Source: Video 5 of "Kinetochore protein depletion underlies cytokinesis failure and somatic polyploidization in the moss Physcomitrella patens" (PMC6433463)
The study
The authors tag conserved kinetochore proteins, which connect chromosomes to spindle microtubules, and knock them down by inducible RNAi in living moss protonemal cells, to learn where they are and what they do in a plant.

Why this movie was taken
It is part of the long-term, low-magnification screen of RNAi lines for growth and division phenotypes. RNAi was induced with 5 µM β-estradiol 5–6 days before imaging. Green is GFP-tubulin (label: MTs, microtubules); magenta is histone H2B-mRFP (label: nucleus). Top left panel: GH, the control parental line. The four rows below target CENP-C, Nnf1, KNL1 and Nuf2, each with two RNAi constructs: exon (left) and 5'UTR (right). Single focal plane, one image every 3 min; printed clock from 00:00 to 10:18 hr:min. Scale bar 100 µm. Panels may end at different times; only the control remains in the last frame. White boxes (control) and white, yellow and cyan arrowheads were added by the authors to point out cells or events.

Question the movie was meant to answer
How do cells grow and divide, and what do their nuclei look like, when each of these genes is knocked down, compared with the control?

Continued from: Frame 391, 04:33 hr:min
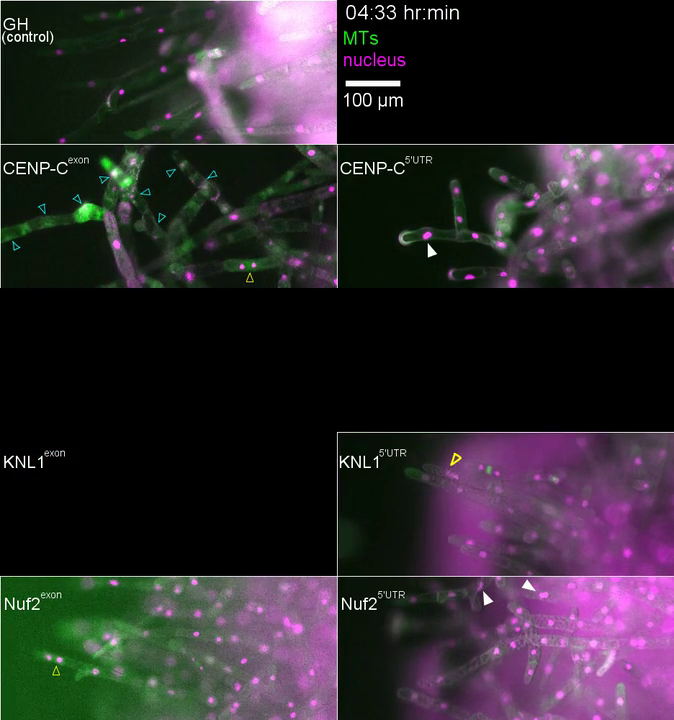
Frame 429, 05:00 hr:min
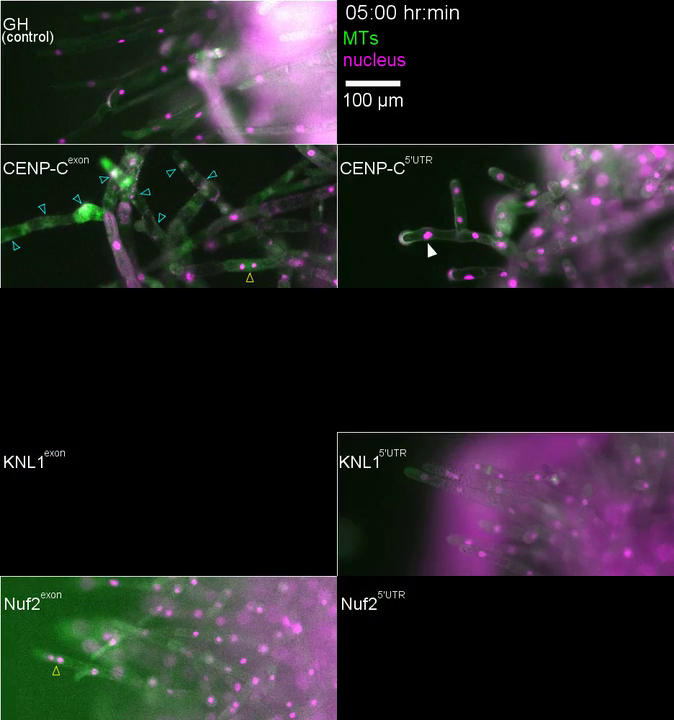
The second KNL1 5'UTR cell is finishing cytokinesis. Its phragmoplast, compact at first, broadens across the cell by 05:00 while it dims, and the two nuclei stay apart, as expected when a plate expands to the side walls, although the plate itself is not resolved. In the neighbouring marked cell, by contrast, the paired nuclei stay close together with no renewed tubulin between them, which still favours failed cytokinesis.

In Nuf2 exon, the two nuclei of the marked cell have drawn slightly closer, from about 20 to 16 µm. A completed plate should keep them apart, so this cell may also be becoming binucleate, but the shift is small. The CENP-C exon daughters keep their spacing.

The Nuf2 5'UTR recording has ended. Its arrowed cells held misshapen or closely paired nuclei to the last, consistent with earlier missegregation or failed cytokinesis, and its first yellow-marked cell ended with reunited nuclei. The arrowed CENP-C 5'UTR nucleus continues to round up from its earlier lobed shape, so that shape is not fixed, but its apical cell still shows no visible extension.

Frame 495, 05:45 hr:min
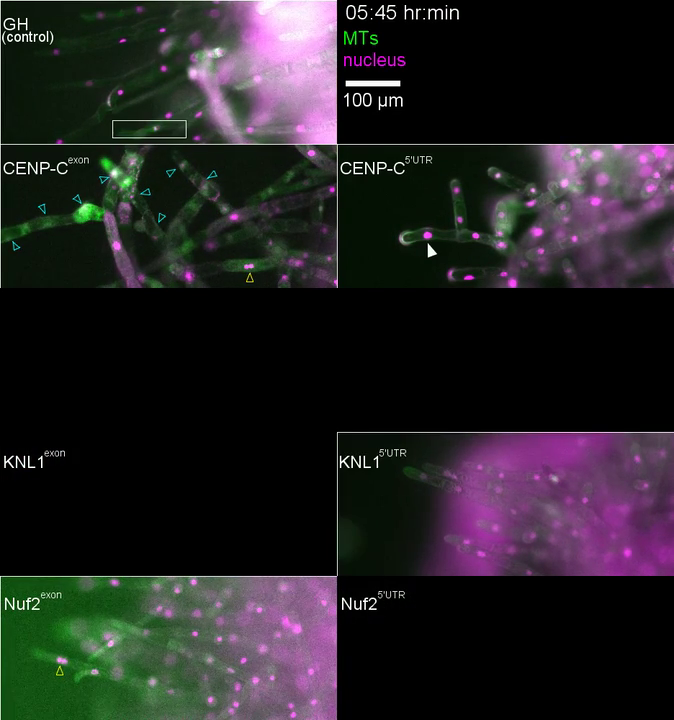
In two lines, cells that eventually segregated their chromatin now appear to have failed cytokinesis. In the marked CENP-C exon cell, the daughter nuclei, still clearly apart at 05:00, have drawn together until they touch, with no tubulin array between them. A finished cell plate should have blocked this, so the cell is probably binucleate, and the stable spacing I reported at 05:00 did not last. The marked Nuf2 exon nuclei have also closed up, meeting by about 05:18, which strengthens the earlier suspicion. Microtubule-based positioning probably draws both nuclei toward a shared cell centre. Chromatin left in the division plane could have disrupted plate formation, but none is resolved.

The second KNL1 5'UTR cell has lost its midzone tubulin while its nuclei stay apart, which favours completed division there.

In CENP-C 5'UTR, another apical cell condensed its chromatin at about 05:06–05:15 and has kept tubulin on it since, so it has probably been in mitosis for at least 30 min without anaphase. In the control, the newly boxed cell concentrates tubulin on its chromatin at about 05:42 and is probably entering mitosis. The arrowed CENP-C 5'UTR apical cell still shows no visible tip growth; its nucleus is now nearly round.

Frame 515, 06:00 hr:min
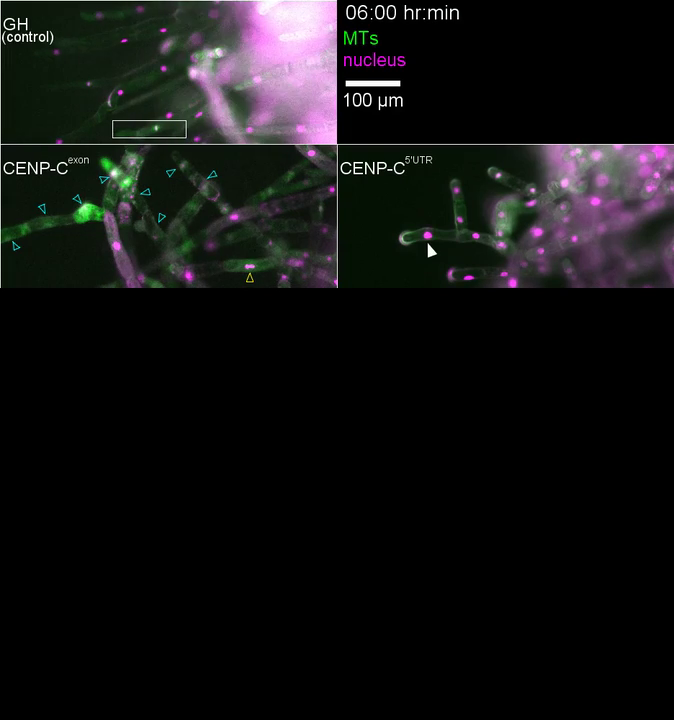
The boxed control cell is in metaphase. Since 05:42–05:45 its tubulin has gathered around compact chromatin, and by 06:00 H2B forms a narrow bar across the spindle with tubulin on both sides; no daughter masses have separated yet. A second control cell, nearer the outer filaments, condensed its chromatin and gathered tubulin from about 05:51 and is also in mitosis. Neither has exceeded a normal duration.

In CENP-C 5'UTR, the apical cell that condensed at about 05:06–05:15 still holds tubulin on one compact chromatin mass 45–55 min later, so it is delayed, as expected if CENP-C loss weakens kinetochore attachment.

The CENP-C exon nuclei remain touching with no tubulin between them, and the Nuf2 exon pair stayed together until its recording ended, so both cells still look binucleate. The KNL1 5'UTR recording has also stopped, with its marked pair of nuclei still together and the second cell's daughters apart. The arrowed CENP-C 5'UTR apical cell shows no visible extension.

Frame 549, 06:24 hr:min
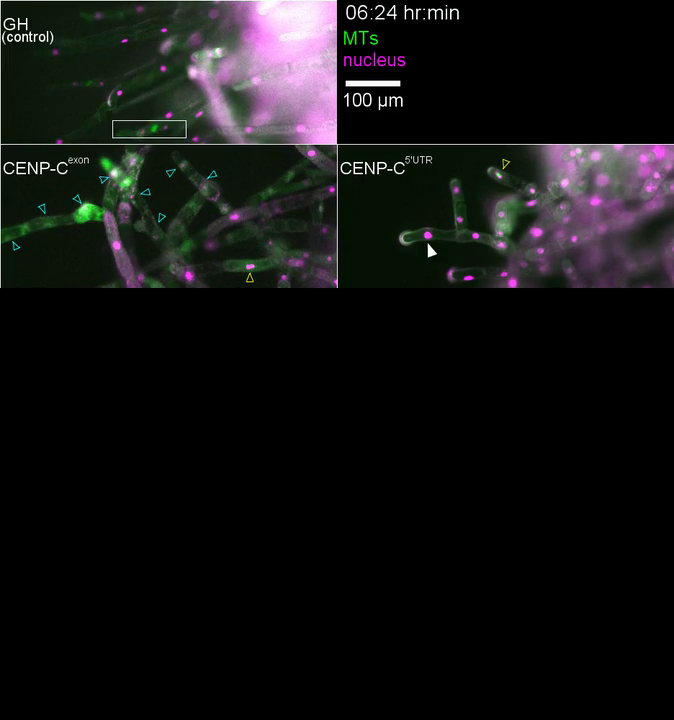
The boxed control cell goes through anaphase and is now in cytokinesis. Its chromatin splits at about 06:03, some 20 min after tubulin gathered on it, and by 06:24 a bright array lies between two H2B masses moving apart, as expected of a phragmoplast building the cell plate. The second control cell nearby also segregates at about 06:03, only 12 min after it condensed, and holds a phragmoplast between its daughters. The CENP-C exon cell needed more than 3 h 20 min, which suggests that efficient kinetochore attachment sets the pace.

In CENP-C 5'UTR, the delayed apical cell, now marked in yellow, stretches its chromatin at 06:21 and by 06:24 appears to be in anaphase: a bright H2B mass lies on the basal side of the tubulin and a much fainter one on the apical side. It spent about 70–75 min in mitosis. The unequal masses suggest missegregation, though one daughter could be out of focus.

The paired CENP-C exon nuclei now form a single two-lobed shape with no tubulin array between them. This strengthens the case for failed cytokinesis, although contact cannot be distinguished from nuclear fusion. The white-arrowed CENP-C 5'UTR cell shows no visible extension.

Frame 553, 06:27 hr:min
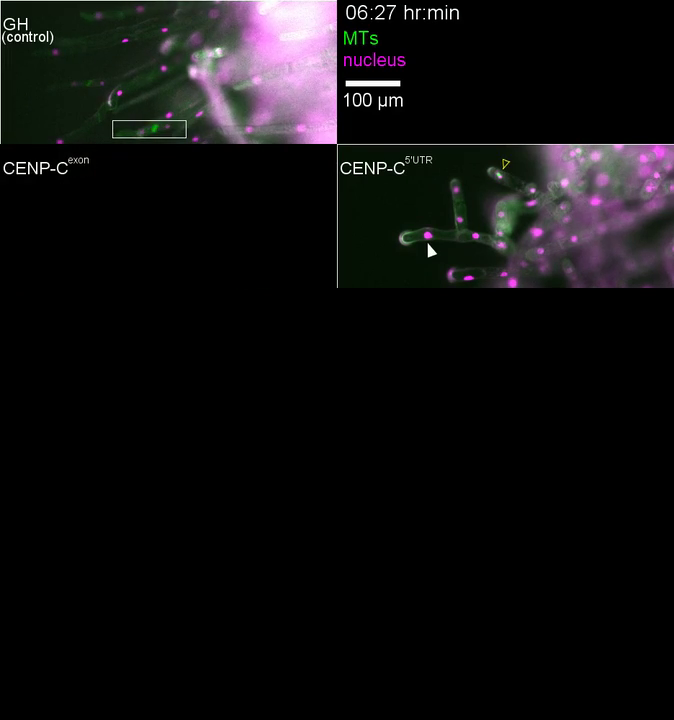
No cell visibly changes stage in these three minutes. The boxed control cell still holds its phragmoplast between two faint H2B masses, and the second control cell keeps its tubulin focus, as expected while both cell plates are being built. The yellow-marked CENP-C 5'UTR apical cell keeps tubulin between its bright basal H2B mass and the fainter apical one, consistent with an early phragmoplast after a delayed and probably unequal segregation.

The CENP-C exon recording has now ended, so its last state is the outcome we have. The marked cell passed through a severe mitotic delay, segregated its chromatin, then ended with a two-lobed nuclear body and no tubulin array between the lobes, which favours failed cytokinesis. Whether the two nuclei would have fused is unknown. The cyan-marked cells showed no recovery to the last, consistent with dying cells, perhaps after earlier missegregation. The white-arrowed CENP-C 5'UTR cell still shows no tip extension.

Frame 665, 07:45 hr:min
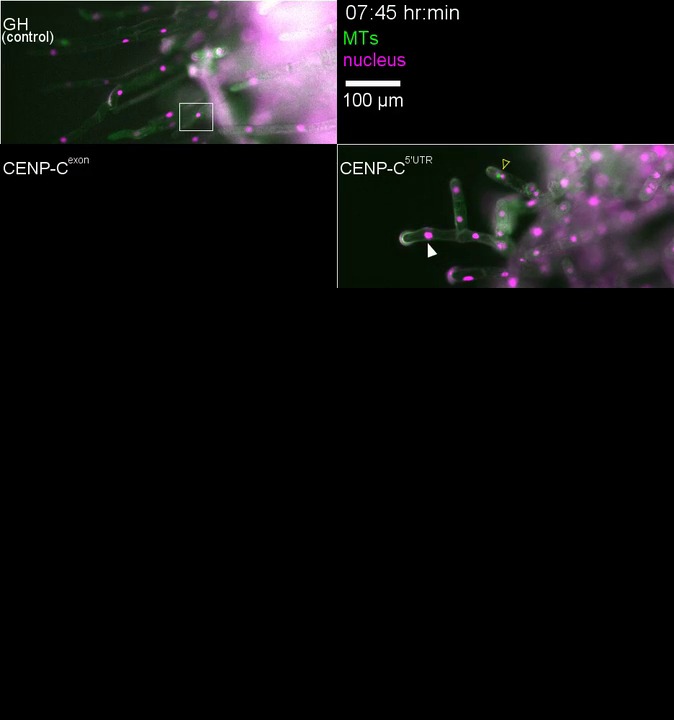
The yellow-marked CENP-C 5'UTR apical cell is stuck in an abnormal cytokinesis. Its tubulin stays a compact focus between a bright basal H2B mass and a much fainter apical one for about 80 min after segregation, without visibly broadening, and is still present at 07:45. A normal phragmoplast widens toward the side walls, so this plate may not be expanding, perhaps because chromatin lies in its path.

A second CENP-C 5'UTR cell, at the base of that filament, behaves almost normally. Tubulin sharpens on its chromatin at about 06:48, two H2B masses separate at 06:57, and they stay apart as the tubulin between them disperses. The effective knockdown therefore probably varies even between neighbouring cells.

In the control, the first boxed cell's phragmoplast broadened, faded and was indistinct by about 07:06, roughly an hour after it began to form, with its nuclei about 60 µm apart, as expected if the plate was finished. The second control cell also lost its tubulin focus. The newly boxed control cell has tubulin overlapping its compact chromatin and is probably entering mitosis.

The white-arrowed CENP-C 5'UTR cell still shows no visible tip extension over these 78 min, so its growth appears to have stopped, possibly because earlier chromosome loss left its nucleus unable to support it.

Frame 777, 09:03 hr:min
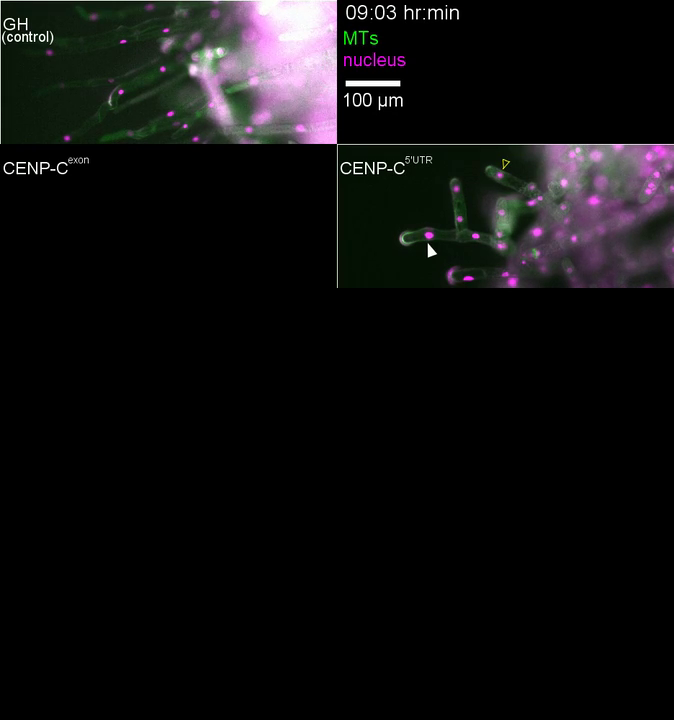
The boxed control cell has apparently completed a normal division. Tubulin and H2B overlap at first, H2B splits at about 08:09–08:12, and tubulin then forms a midzone focus consistent with a phragmoplast, which by 09:03 has faded to a trace. The two nuclei have moved well over 50 µm apart along the filament, on either side of the division site. Such spacing fits daughters moving to their own cell centres behind a finished plate, unlike the knockdown pairs that drew back together.

In the yellow-marked CENP-C 5'UTR cell, the tubulin focus disperses by about 08:12 and the faint apical H2B mass joins the brighter one, leaving a single rounded nucleus from about 08:18. Cytokinesis has therefore probably failed.

Deeper in the same colony, another CENP-C-depleted cell holds tubulin on its chromatin at 08:09 and 08:24. By 08:39 a tubulin focus stands apart from the H2B, and it persists at 09:03 with chromatin beside it, probably as a phragmoplast. Depleted cells therefore still enter and leave mitosis.

The white-arrowed cell still shows no tip extension, whereas a lower control filament has pushed its apex forward by roughly 15 µm over these 78 min.

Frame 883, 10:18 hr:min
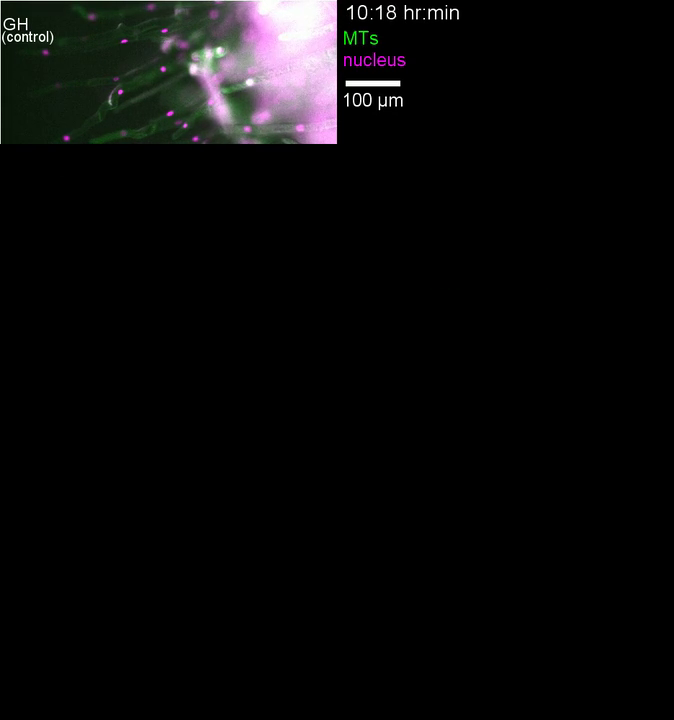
The control colony is still cycling and growing as the movie ends. In a cell near the dense part of the colony, tubulin becomes concentrated on the compact H2B-marked nucleus by 10:18, probably marking mitotic entry, though no segregation is recorded. The apex of a lower control filament has advanced about 11 µm per hour, and in an outlying filament one nucleus has moved several micrometres toward the tip over 75 min, as expected of a nucleus keeping its place behind a growing apex.

The CENP-C 5'UTR recording stops after 09:39 with no new outcome. The yellow-marked cell keeps the one rounded nucleus formed when its two chromatin masses rejoined, so cytokinesis there probably failed. The deeper cell retains some tubulin beside its chromatin about an hour after segregation, which is not clearly slower than the control. The white-arrowed cell never visibly extended.

Together, the knockdown cells could enter mitosis, but several were delayed and some probably became binucleate, while neighbours in the same lines divided almost normally. Chromosome missegregation is suggested by unequal chromatin masses and misshapen nuclei, but lagging chromosomes were never clearly resolved.

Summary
Protonemal cells divide by attaching spindle microtubules to kinetochores, segregating chromosomes, then building a cell plate with a phragmoplast. Four control cells segregated about 12–25 min after tubulin gathered on chromatin (03:36, two at 06:03, and 08:09). In the boxed ones, phragmoplasts faded within about an hour and daughter nuclei moved 50 µm or more apart.

Knockdown cells still entered mitosis but were often slow. CENP-C exon and Nuf2 exon cells held unsegregated chromatin from 00:00 for over 3 h, Nnf1 5'UTR and Nnf1 exon cells for about 2 h, and Nuf2 5'UTR and CENP-C 5'UTR cells for over an hour (segregating at 01:18–01:30 and 06:24). The marked KNL1 5'UTR cell took about 30 min.

All these cells segregated, but the marked daughters usually drew back together: Nnf1 exon by 01:48, Nnf1 5'UTR by 03:06, Nuf2 5'UTR by 03:18, KNL1 5'UTR by 04:00, Nuf2 exon by 05:18, CENP-C exon by 05:42 and CENP-C 5'UTR by 08:18. Cytokinesis probably failed in each; the second marked Nnf1 exon cell had no recorded outcome. Unmarked neighbours in Nnf1, Nuf2, KNL1 and CENP-C 5'UTR lines divided almost like controls.

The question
Largely answered for division. All four genes gave delayed mitosis, reunited daughter nuclei or both, although the KNL1 delay was mild. Misshapen nuclei show best in CENP-C 5'UTR and KNL1 exon at 00:00; the arrowed CENP-C 5'UTR nucleus later rounded. Growth is partly answered: one control apex advanced about 11 µm per hour and another about 3, while the arrowed CENP-C 5'UTR tip stayed fixed for 9.6 h; a Nnf1 5'UTR apex still advanced. Few cells, differing recording lengths, variable knockdown and authors' choice of marked cells prevent ranking the genes. Missegregation is suggested by unequal chromatin masses, not resolved.

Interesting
1. Reunited nuclei may merge. The Nnf1 exon pair becomes one elongated body by about 02:00, and CENP-C exon ends two-lobed. Failed cytokinesis could thus create polyploid cells; other moss work reports that some protonemal cells re-enter the cycle after it, doubling the genome (PMC9072379). Confident of reunion, unsure of fusion. Test with a nuclear-envelope marker and DNA-content measurements.

2. Failing cells may stall phragmoplast expansion. In the marked KNL1 5'UTR and Nnf1 5'UTR cells the midzone tubulin stayed a compact focus, 12 µm wide or less, whereas in the second KNL1 cell and the Nuf2 5'UTR side branch it broadened to about 20 µm. CENP-C exon is an exception, widening late as it faded. Lagging chromatin in the midzone could block expansion. Moderate confidence. Test by imaging chromosomes and a plate dye at high magnification.

3. The CENP-C exon delay did not end suddenly: H2B spread along the spindle for about 30 min before splitting at 03:24, with an off-axis speck beforehand. Chromosomes may have drifted apart without firm attachment, or the cell slipped through the checkpoint. Confident of the delay, not the cause. Test by imaging Mad2 and cyclin B.

4. The non-growing CENP-C 5'UTR apex keeps a bright cap throughout, and a lower apical cell builds a similar crescent from about 01:30. The crescent grows mainly in the H2B channel, so tubulin accumulation is unlikely; wall thickening or autofluorescence fits better. Low confidence. Test with wall and callose stains, and with a line lacking the reporters.

